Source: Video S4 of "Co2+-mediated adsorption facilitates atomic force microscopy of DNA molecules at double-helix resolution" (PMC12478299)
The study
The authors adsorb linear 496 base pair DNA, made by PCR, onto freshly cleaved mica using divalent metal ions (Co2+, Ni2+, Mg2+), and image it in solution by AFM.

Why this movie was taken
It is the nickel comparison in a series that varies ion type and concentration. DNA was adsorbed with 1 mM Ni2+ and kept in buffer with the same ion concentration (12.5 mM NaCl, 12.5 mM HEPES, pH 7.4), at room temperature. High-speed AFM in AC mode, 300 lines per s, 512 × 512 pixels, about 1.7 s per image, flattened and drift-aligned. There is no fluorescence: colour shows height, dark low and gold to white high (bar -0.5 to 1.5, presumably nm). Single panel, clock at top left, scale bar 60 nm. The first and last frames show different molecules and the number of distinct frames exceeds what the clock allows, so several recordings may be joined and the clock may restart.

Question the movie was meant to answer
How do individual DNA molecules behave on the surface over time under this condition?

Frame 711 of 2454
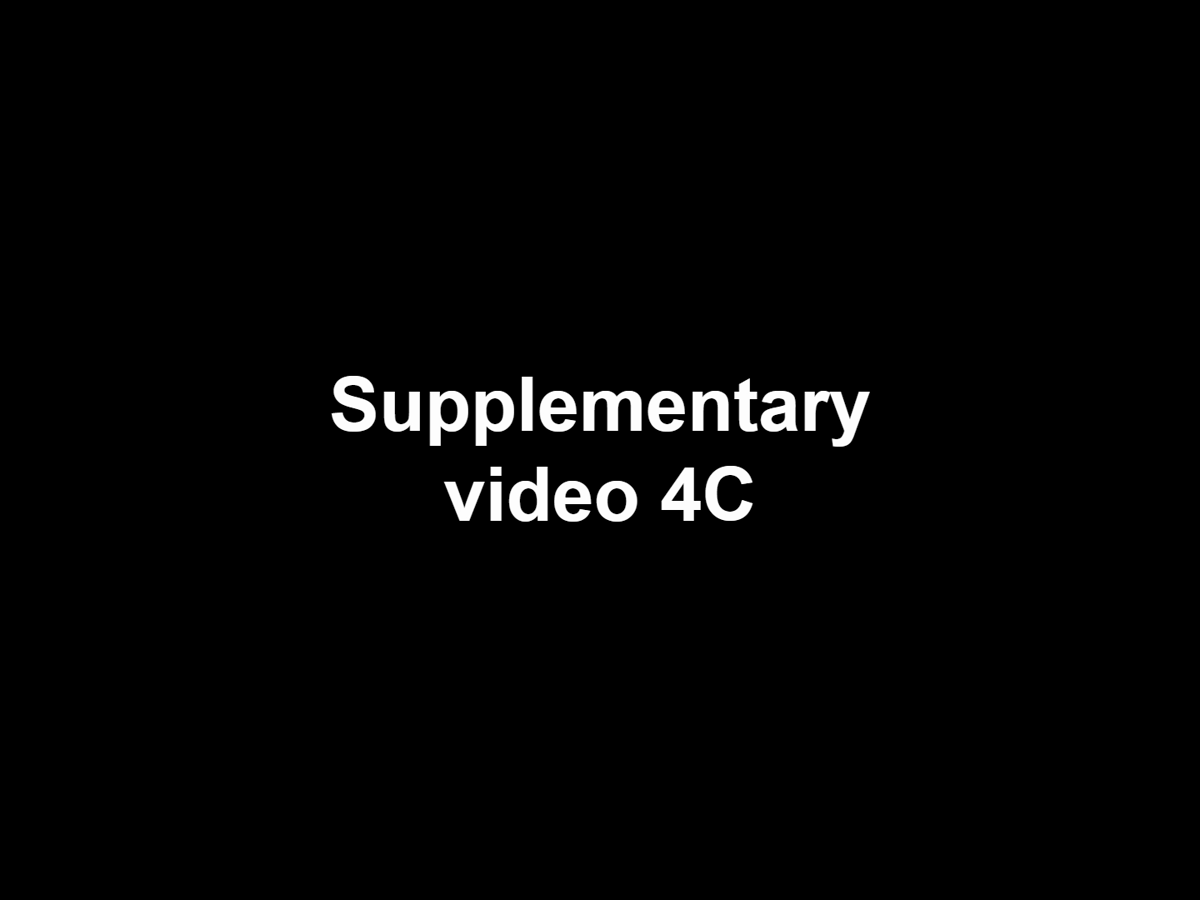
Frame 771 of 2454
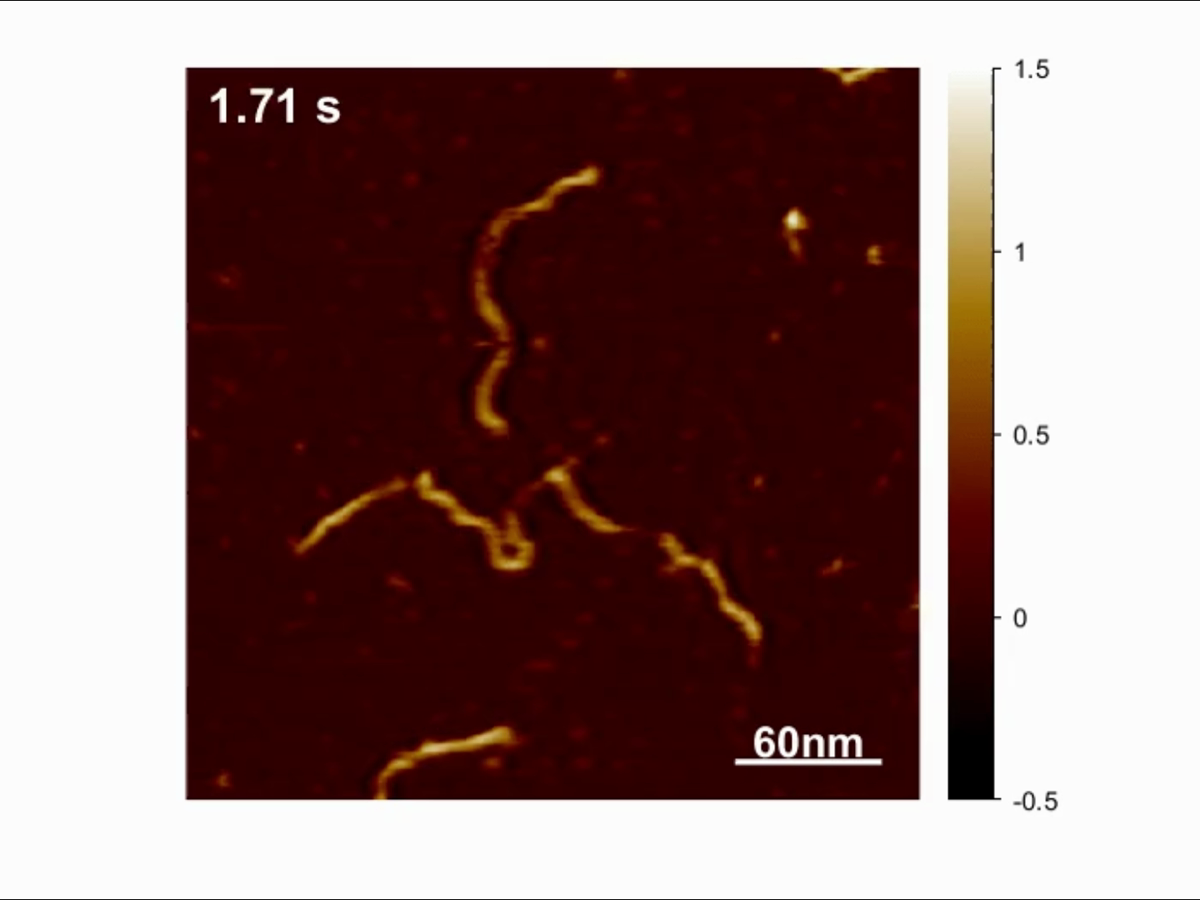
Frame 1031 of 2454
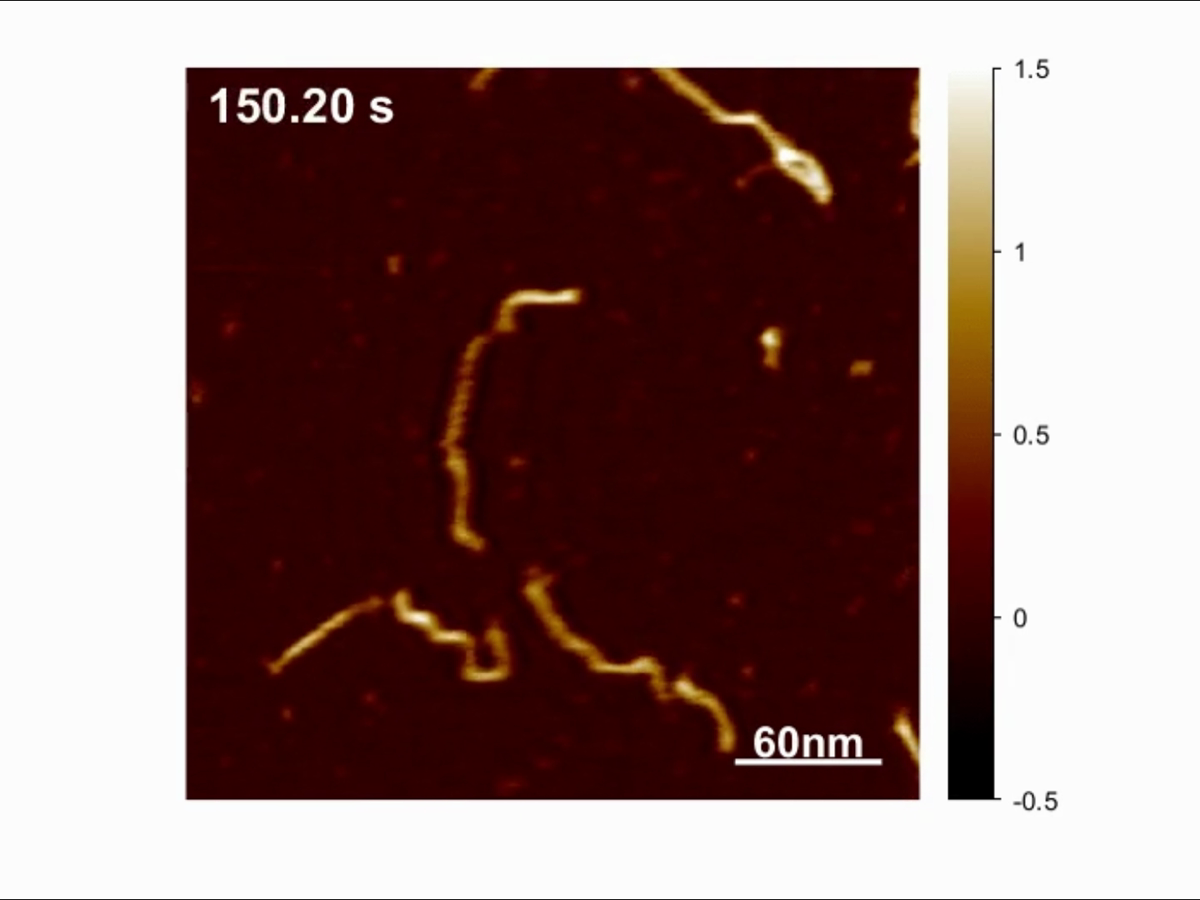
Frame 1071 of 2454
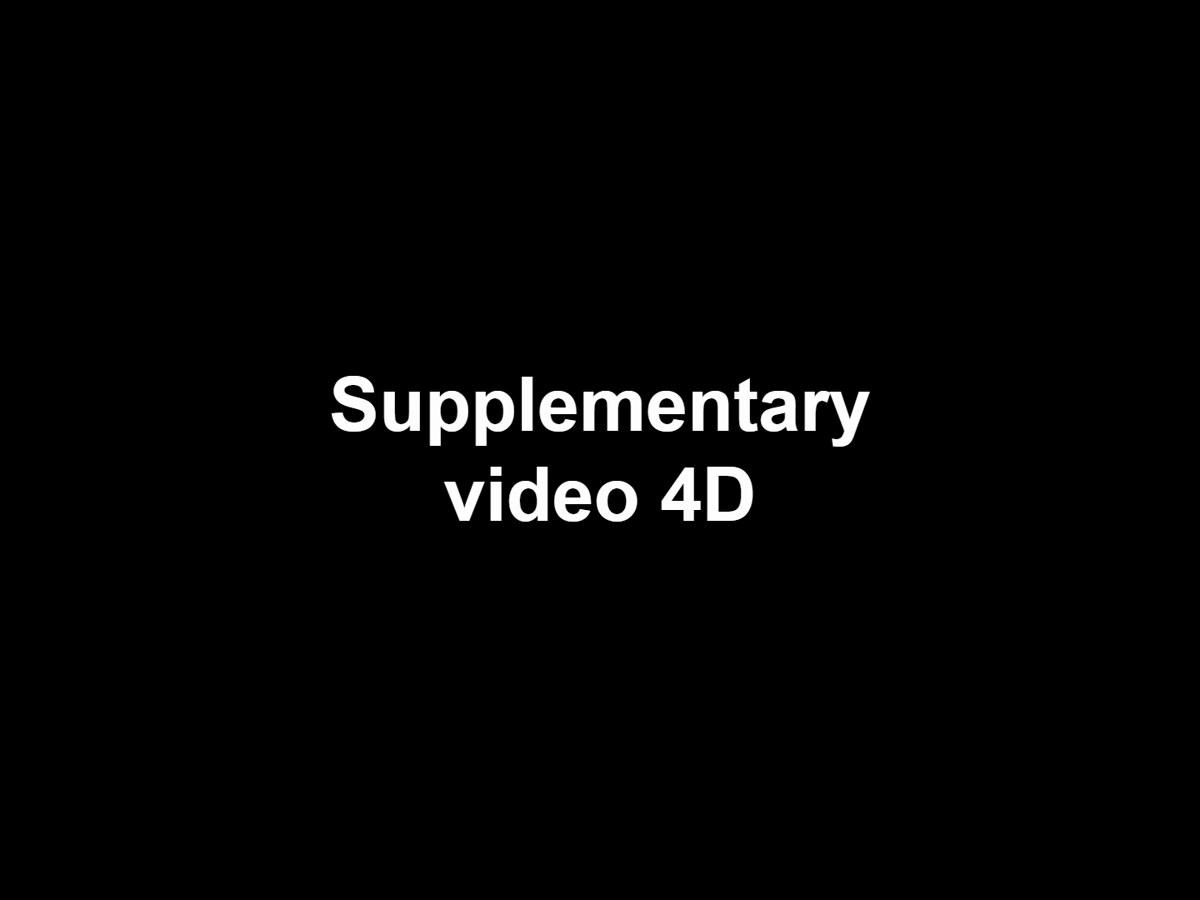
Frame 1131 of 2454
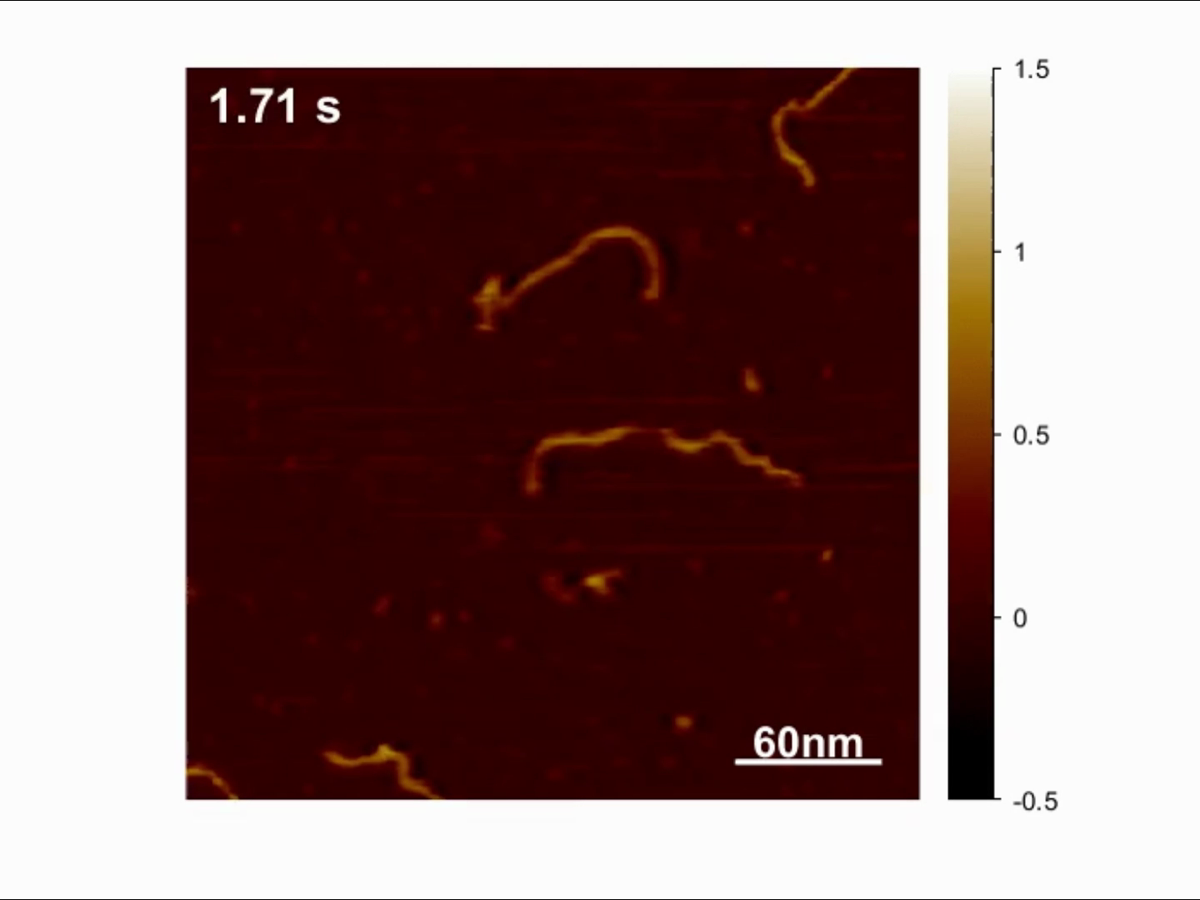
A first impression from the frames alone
A fixed low spot precedes a sharp hinge at about the same site. Seen: a thin, low notch is present at about the same distance from the upper end at 90, 125, 150 and 159 s. The notes place the sharp bend near this end at about 137 s, so the notch was there first and the bend formed next to it. Unlike the wandering gaps in 4D, this one keeps its place along the molecule. Inference: a local defect, such as a nick, a melted bubble or an AT-rich stretch, may have acted as a hinge where the DNA later kinked. A stretch without ion bridges would also give a low notch and allow pivoting. The link between notch and hinge is not in the earlier notes.

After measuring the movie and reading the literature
DNA suddenly thins at one fixed spot
In one surface-bound DNA molecule, a stretch of about 10 nm suddenly looked thin and stayed so for the last 80 seconds, but the sharp bend that came about 45 seconds later formed some 18 nm away, so the thin spot was not the main hinge.

What cannot be tested comes first: the cause. It would need the retrace and force channels, the sequence, and DNA with a known gap; none is available here. Everything below about the event rests on one molecule.

A 496 bp DNA molecule lies on mica, held by divalent ions (nickel by file order). The first reader saw a thin notch that kept its place and thought it later became a hinge. I followed height and bending along the contour in 60 images.

The notch is real and more abrupt than described. In the 14 images before frame 926 that spot is 0.65-0.84 nm tall; in 29 of 29 images afterwards it is 0.20-0.37 nm. It stays 44.6±2.0 nm from one end and 97.9±1.7 nm from the other, is about 10 nm long, and the contour length is unchanged. It was not spotless before: one image at frame 851 dipped and recovered, and the first images were somewhat low. Feedback undershoot is unlikely.

The hinge link fails. A sharp bend forms later, at about 133-144 s, at 27.8±1.5 nm, which is 18.6±1.2 nm from the notch. The largest bend lies at the notch in 0 of 14 late images. In fairness, the angle at the notch also changed, by 11 to 25 degrees in the opposite sense, so the piece between swung as a unit and some give at the notch is possible. Its fluctuation rose over time, but so did that of other sites.

Two explanations remain for the notch. One is a change in contact with mica or tip. A neighbour had a gap that healed within 20 s, and another has a low stretch from the start. The other is strand opening: in liquid with nickel, single strands were reported at about 0.3 nm against 0.8 nm for duplex, and a 30-nucleotide gap spans 9.6 nm. The numbers match; the expected mobility is missing.

Long-lived notches occur in 3 of 21 tracks here (probably two molecules), 1 of 15 at 0.25 mM cobalt, and 0 of 18 at 0.5 and 1 mM cobalt. This would fit weaker binding, but the numbers are too small to claim it. Positions agree only partly, and 4A disagrees.

The paper plots circularity variance (Fig. 5B) and does not mention such events. The nearest opened paper is PMC9025965. What is left as new is the timed onset of one thin spot, cause unknown.

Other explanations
1. Local strand opening, a frayed nick or short single-stranded stretch, possibly tip-induced (about 35%, inferred). For: abrupt, fixed, contour conserved; 0.20-0.37 nm resembles ssDNA 0.3 vs dsDNA 0.8 nm on Ni-mica in liquid; about 10 nm resembles the 9.6 nm span of a 30-nt gap. Against: no clear extra flexibility. Bend SD at the notch did rise, 5.0 to 6.9 to 8.9 deg, but other sites rose too, 6.4 to 8.4 to 9.1. Height alone cannot tell strand state.
2. Sequence-directed melting (under 10%, within rival 1). For: 0.31-0.32 in 4C, and folded 0.31-0.33 in two S3 tracks, one of them with a run of only 9 of 13 images. Against: 4A at 0.21, the neighbouring 4C molecules do not clearly match, most tracks have no lasting notch, all with the same sequence. Post hoc; sequence not available here.
3. Double-strand break (about 5%). Against: contour conserved, faint link in 29 of 29 images.
4. Imaging artefact (about 5%). Against: row, background and drift checks. Trace/retrace not available.
5. Notch as the hinge (about 5%). Against: 0 of 14 late images have the largest bend at the notch; separation 18.6±1.2 nm. For a weak form: net bend changed by +11 to +25 deg at 40-48 nm, second to -43 to -46 at 25-30 nm, so the piece between swung after the notch formed. One molecule cannot show cause.

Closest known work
Nearest opened: PMC9025965 (keyword passages): liquid AFM with nickel imaging buffer after peroxynitrite; ssDNA about 0.3 nm high, 7 nm wide; dsDNA 0.8 and 16 nm; nicks soften DNA. Same: ion, height contrast. Differs: chemical damage, no opening followed within one duplex.
PMC9655958 (passages): linear 30-nt gap construct spans 9.6 nm, gap too low to trace; time-lapse of nanorings. Differs: engineered gap, very mobile joint.
PMC7887228 (passages): defects in supercoiled minicircles appear as thin or disrupted DNA with kinks or hinges; none in the relaxed topoisomer. Differs: supercoiled, kink at the defect.
PMC8587808 (passages): review, nothing matching in the passages read.
Abstract only: PMC4267637 (bending vs kinking), PMC8141082 (kinking and unzipping on films).
Left as new: only the timed onset and persistence of one thin spot in one linear molecule, cause unknown. Ten or fewer keyword searches cannot prove absence.

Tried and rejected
Notch as main hinge: rejected, 0 of 14 late images, about 18 nm apart. Feedback undershoot: not supported. Break with separation: not supported. Shared notch position: weak, post hoc, 4A disagrees. Extra flexibility at notches: rank 0.23-0.74 of sites in five tracks, so not unusual (the 4C value there pools before and after). Early traces failed from wrong colour-bar limits and a lost upper end, fixed in a check. A check gave no output, replaced by 28 and 31; the last 6 of 1092 images (S3) were not traced.

